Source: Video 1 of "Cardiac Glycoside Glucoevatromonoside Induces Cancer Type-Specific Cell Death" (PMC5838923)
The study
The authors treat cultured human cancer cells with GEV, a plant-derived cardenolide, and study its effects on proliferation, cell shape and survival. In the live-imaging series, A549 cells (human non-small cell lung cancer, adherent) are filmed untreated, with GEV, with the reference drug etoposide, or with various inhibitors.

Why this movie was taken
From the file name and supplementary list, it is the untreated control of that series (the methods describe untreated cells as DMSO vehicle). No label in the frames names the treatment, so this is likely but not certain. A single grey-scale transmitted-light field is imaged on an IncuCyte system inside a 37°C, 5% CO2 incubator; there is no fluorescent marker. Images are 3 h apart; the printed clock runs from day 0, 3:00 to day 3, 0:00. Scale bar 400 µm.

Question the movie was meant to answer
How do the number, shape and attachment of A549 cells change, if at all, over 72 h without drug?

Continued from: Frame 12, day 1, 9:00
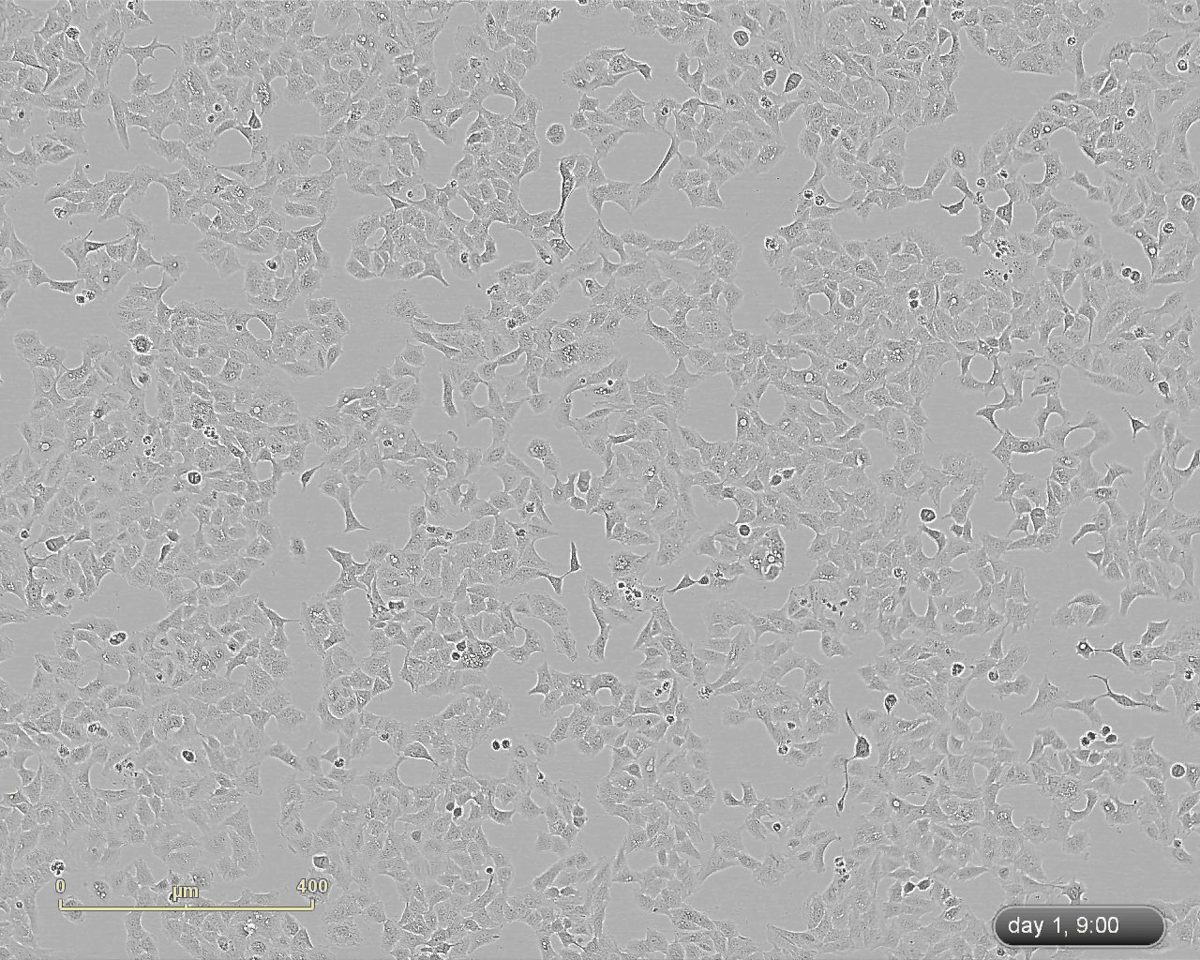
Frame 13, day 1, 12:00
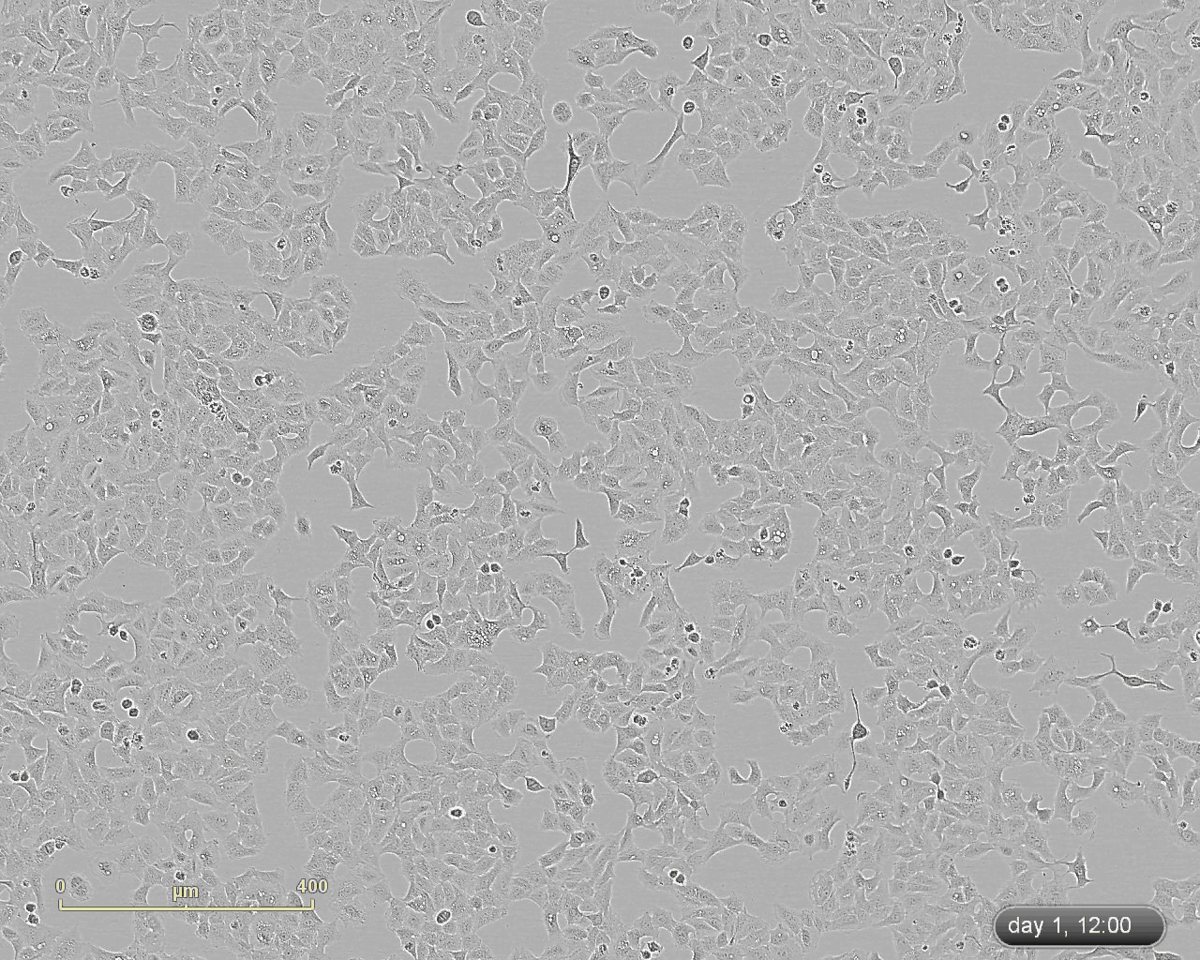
The A549 population is still dividing and restoring attached daughters. The cluster of four round cells on the lower right has given way to flat cells at about the same site, supporting my reading of two neighbouring divisions whose daughters rebuilt adhesions together. New tight pairs meanwhile stand where flat cells lay at 9:00, including one inside the dense central-left island. In these cells, adhesion loss, rounding and cytokinesis probably fitted within three hours. Division inside a crowded island also suggests that contact is not yet holding cells in interphase.

The large compact cell on the left is still round, strengthening the case for arrest or a slow death over normal mitosis. Heavily granular cells nearby stay spread, whereas clumps below the central gap remain lodged among intact neighbours, probably as remnants of dead cells. The tailed cell has compacted again between its two thin processes, so I was wrong to suggest early respreading. Main channels remain open.

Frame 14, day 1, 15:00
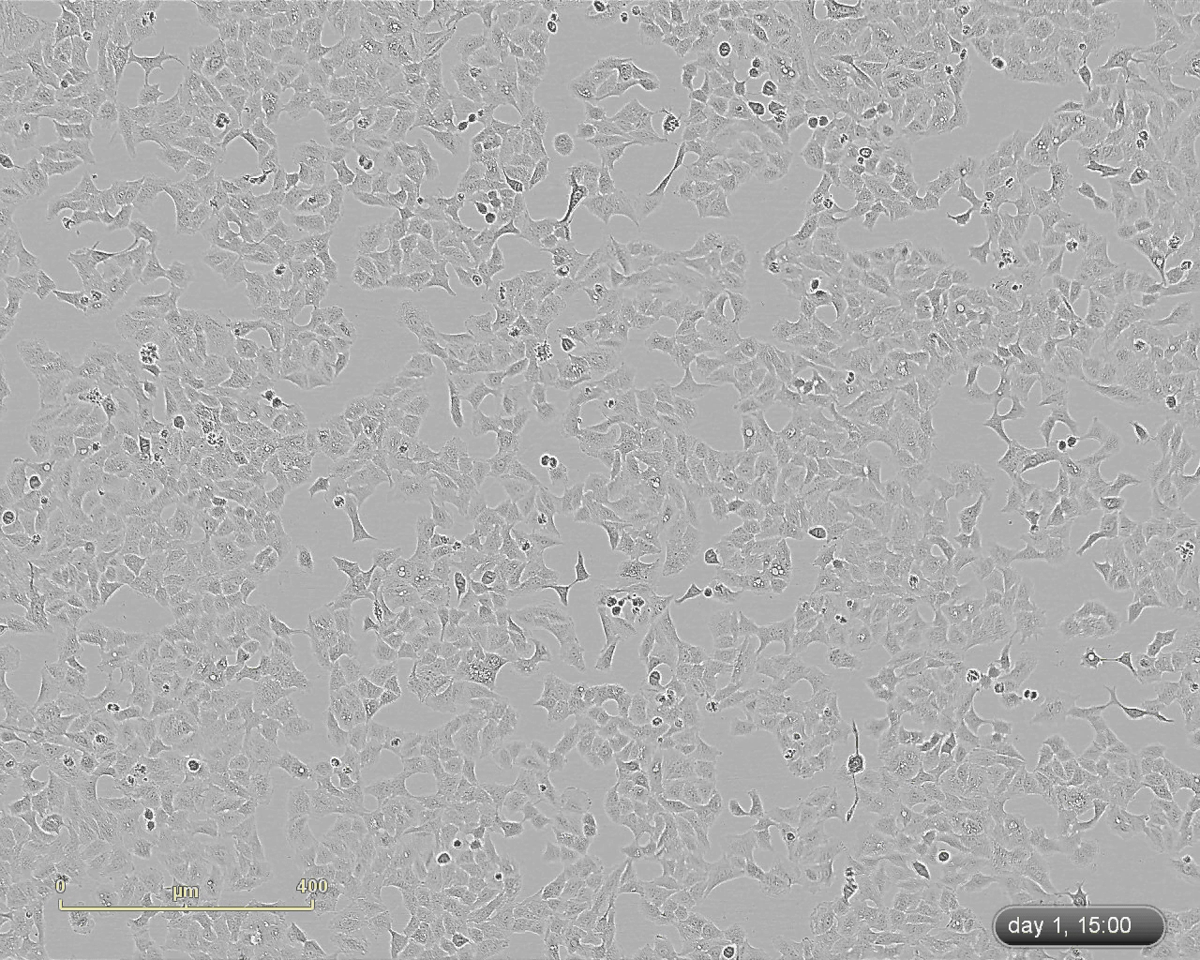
The A549 population continues to divide, and this interval reveals some deaths more clearly. The large compact cell on the left, round for many hours, has become lobed and coarsely granular. This favours blebbing and degeneration, perhaps after a failed or prolonged mitosis, over a cell that would eventually divide. To the right of the wide channel, another cell has become a ragged cluster where only flat cells lay at 12:00, as expected of apoptotic blebbing as the actomyosin cortex contracts, though no death marker confirms it.

Division elsewhere continues alongside these losses. About four compact cells now sit beside a round gap in the upper left island, where flat cells lay before, probably two neighbouring divisions. Near the central gap, a disc-shaped, granular cell that had stayed spread in place since the first day has become a tight pair, so rounding and cytokinesis both fitted within 3 h. A long spell as a quiet, isolated disc therefore did not mean that it had left the cycle. The pair inside the dense central-left island has given way to flatter cells, so crowding has not prevented readhesion. The tailed cell remains tethered. Flat cells now bridge the long channel at the left edge, while the other main channels are still open.

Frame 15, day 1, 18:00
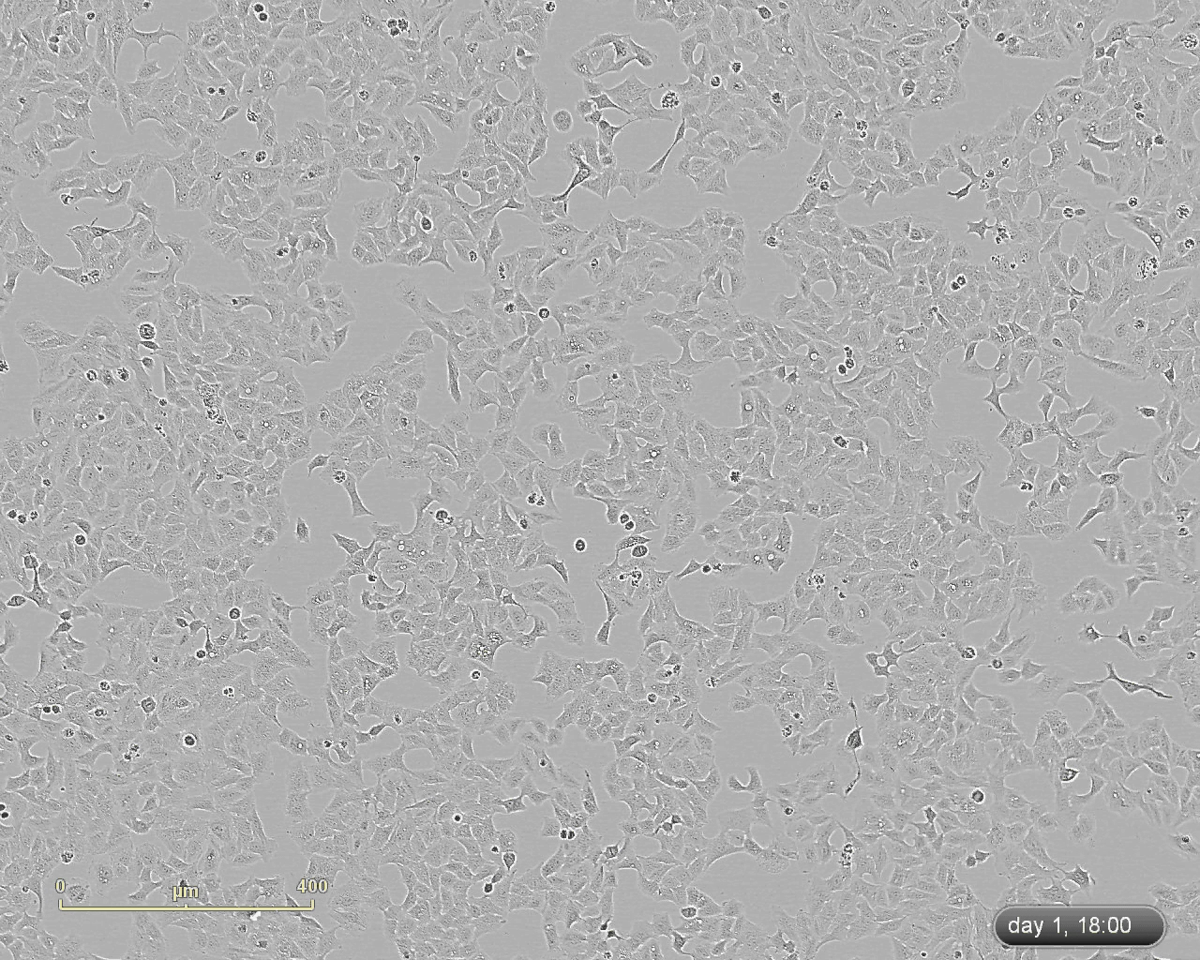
The A549 population continues to divide and restore attached daughters, and isolated cells in the central gap make two steps unusually easy to follow. The tight pair there has become two flat cells side by side at the same site, once a shift of the whole field is allowed for, so both daughters rebuilt adhesions within 3 h. Nearby, where a pointed, spread cell was joined to one neighbour only by a thin process, a round cell now shows a central bar, probably a metaphase plate. That neighbour is still in place, so this is most likely the pointed cell after it let go and rounded for mitosis. The compact cells around the upper-left gap have also flattened, supporting the reading of two divisions.

The large cell on the left is again mostly a single round outline, with coarse granules inside and a small compact cell against it. Its lobes may have been blebs the cortex has retracted, and its fate is unresolved. The tailed cell has slimmed but remains tethered. Open channels persist, so space is not yet limiting most cells.

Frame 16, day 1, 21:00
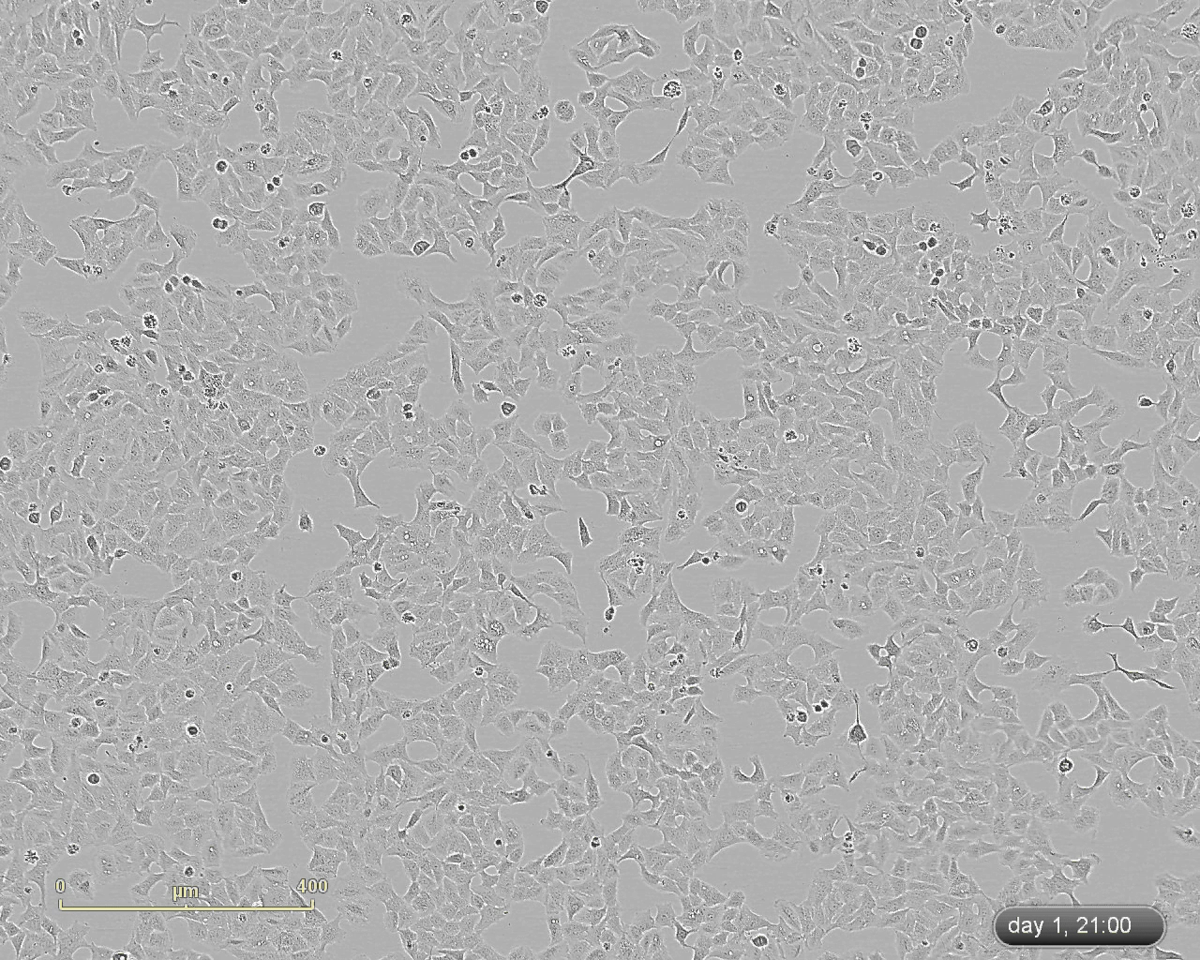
The A549 population keeps dividing and readhering, but one presumed mitosis has an unclear outcome. In the central gap, the isolated round cell that I took for metaphase has been replaced by a single spindle-shaped cell, so the cell or its progeny has re-extended along the substrate. Two separate daughters cannot be made out; they may overlap, or the cell may have left mitosis without dividing. The pair of daughters above it remains spread side by side, showing that siblings can stay together for hours.

New round cells and tight pairs have appeared in the upper-left and upper-right islands, so division is probably still widespread. At the edge of the left channel, a pointed cell has given way to a round, granular one, which could be entering mitosis or dying. The large compact cell on the left is now coarsely clumped inside, again favouring degeneration, although it has not fragmented. The tailed cell has contracted again but remains tethered. The main channels stay open.

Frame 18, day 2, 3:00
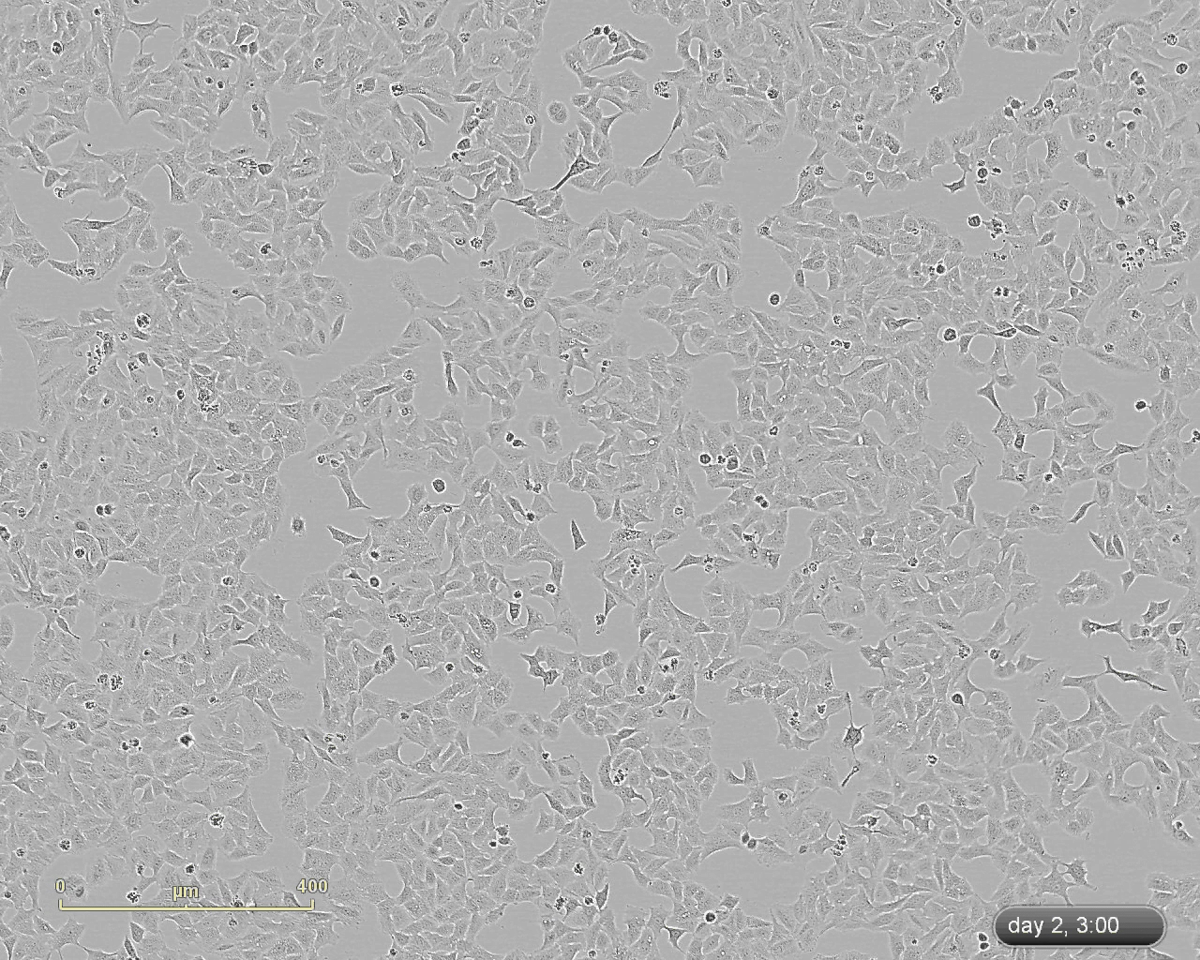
The A549 population keeps dividing and readhering, with two mitoses now bracketed. Inside the dense right-hand island, a cell rounded from a flat layer, showed what is probably a metaphase plate at day 2, 0:00, and was replaced by flat cells by 3:00. At the tip of a tongue in the left channel, a spread cell gave way to a string of compact bodies, probably daughters, and then to flat cells again, so rounding and readhesion fit within 6 h. A star-shaped cell on the upper right stayed spread until 0:00 and has since rounded, probably for mitosis.

Death continues too: compact cells beside the large clumped cell on the left have broken into granules, and fragments persist at the right edge. The granular cell at the left channel stays compact for 6 h, making normal mitosis less likely. The lone central spindle-shaped cell remains single, so failed division is still possible. The tailed cell is angular but tethered, and channels stay open.

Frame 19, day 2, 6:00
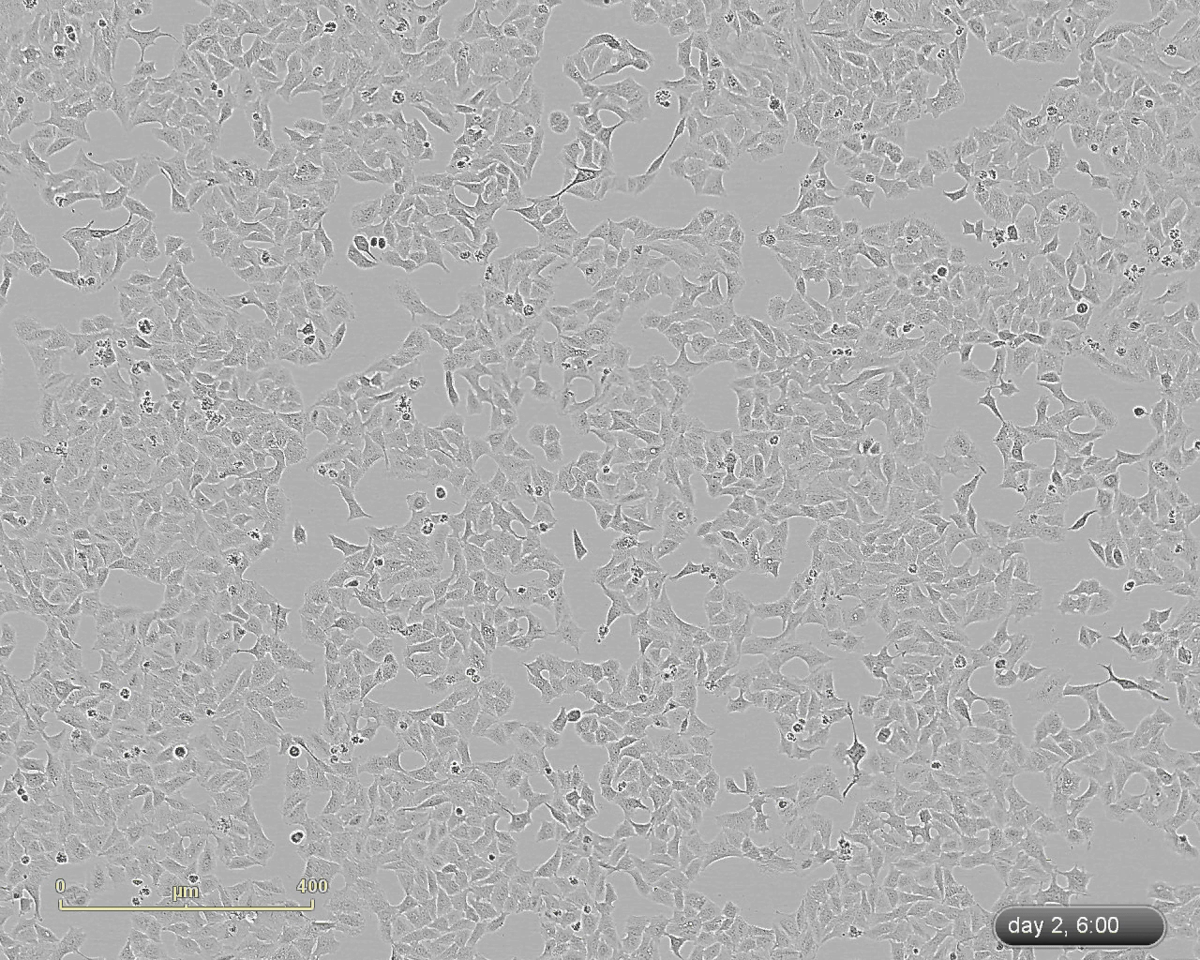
The A549 population keeps returning dividing cells to the sheet. The star-shaped cell on the upper right that had rounded by 3:00 has given way to small, angular, attached cells, probably its daughters, which supports the mitotic reading. A tight pair left of the central gap has likewise been replaced by flat cells, as expected if integrin adhesions re-formed after cytokinesis. At the lower rim of an upper-left island, where only flat cells lay at 3:00, a tight pair of small round cells now stands beside a teardrop-shaped neighbour. The pair has probably just divided; the neighbour may be rounding or respreading.

Death runs alongside: a compact, granular cell in the tongue bordering the left channel has become a cluster of granules, suggesting fragmentation. The granular cell at the edge of that channel remains a small compact clump beside an older one and has not respread, so death now looks likelier than a long mitosis. The central spindle-shaped cell remains single, and the tailed cell remains tethered. Channels are still open, so islands are probably thickening faster than they advance.

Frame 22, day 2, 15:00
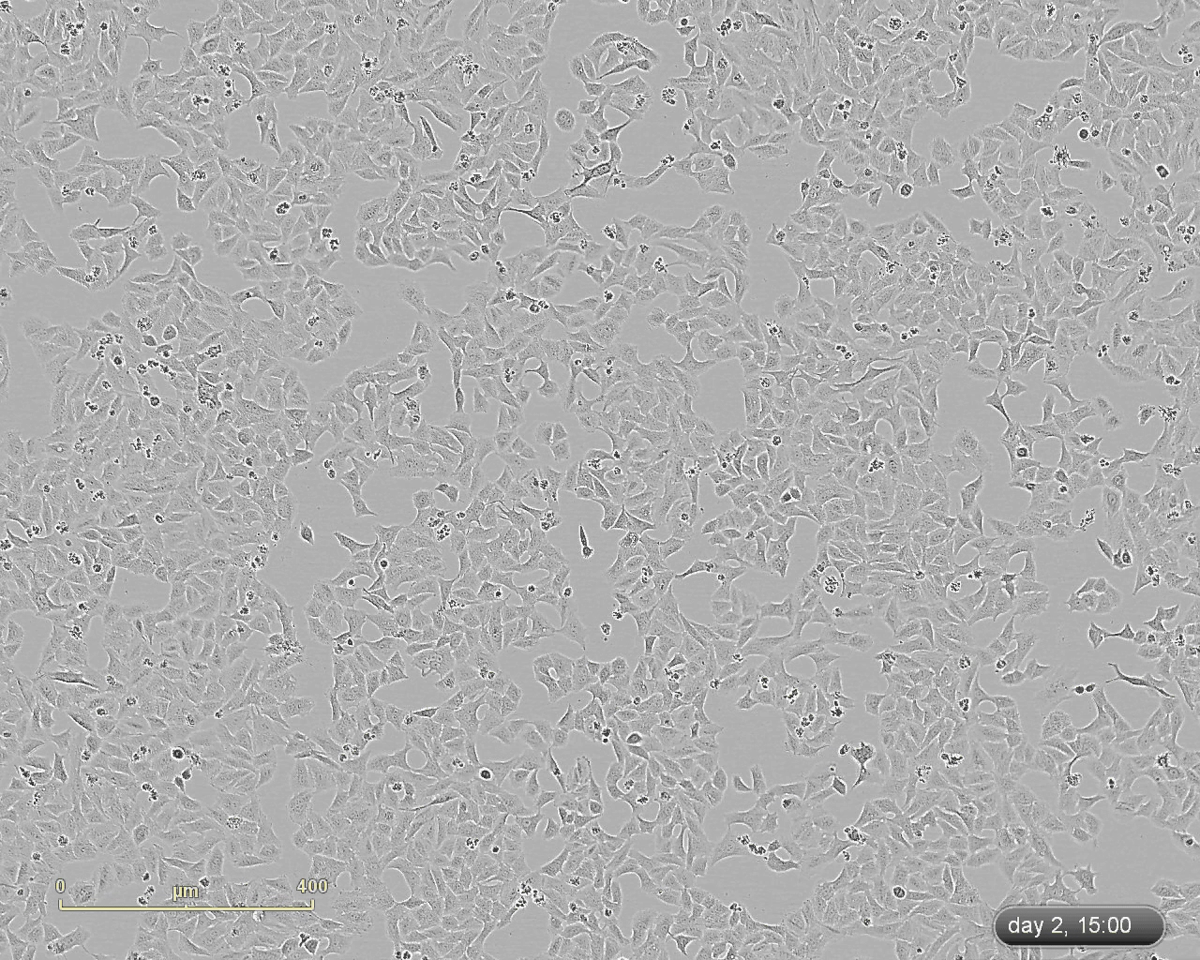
The A549 population still returns dividing cells to the sheet, but death is now more conspicuous and growth no longer clearly outpaces it. Bare substrate, which had shrunk to about 8% of the field by 12:00, is no longer shrinking. The tight pair on the upper-left island's rim, with its teardrop-shaped neighbour, had given way to flat cells by 9:00, supporting division followed by readhesion.

Meanwhile, granular clusters have become more widespread by 15:00, including inside dense islands. A compact group in the lower part of that same island region broke into granules by 12:00 and remained fragmented, favouring apoptosis over mitosis. Remnants can linger, so their number may overstate the current death rate. Nutrient depletion, acidification or mitotic errors are possible causes. Accidental GEV at the study's dose fits poorly, because the GEV-treated cells in the same study round up widely within the first day.

The tailed cell kept its long processes until 12:00, then drew in to a ragged, short-spiked body, probably as its end adhesions failed. The central spindle-shaped cell has pinched into a slender part and a rounded part joined at a waist. It may be two daughters that had lain end to end, or one cell collapsing. Most neighbours stay spread, and channels remain open.

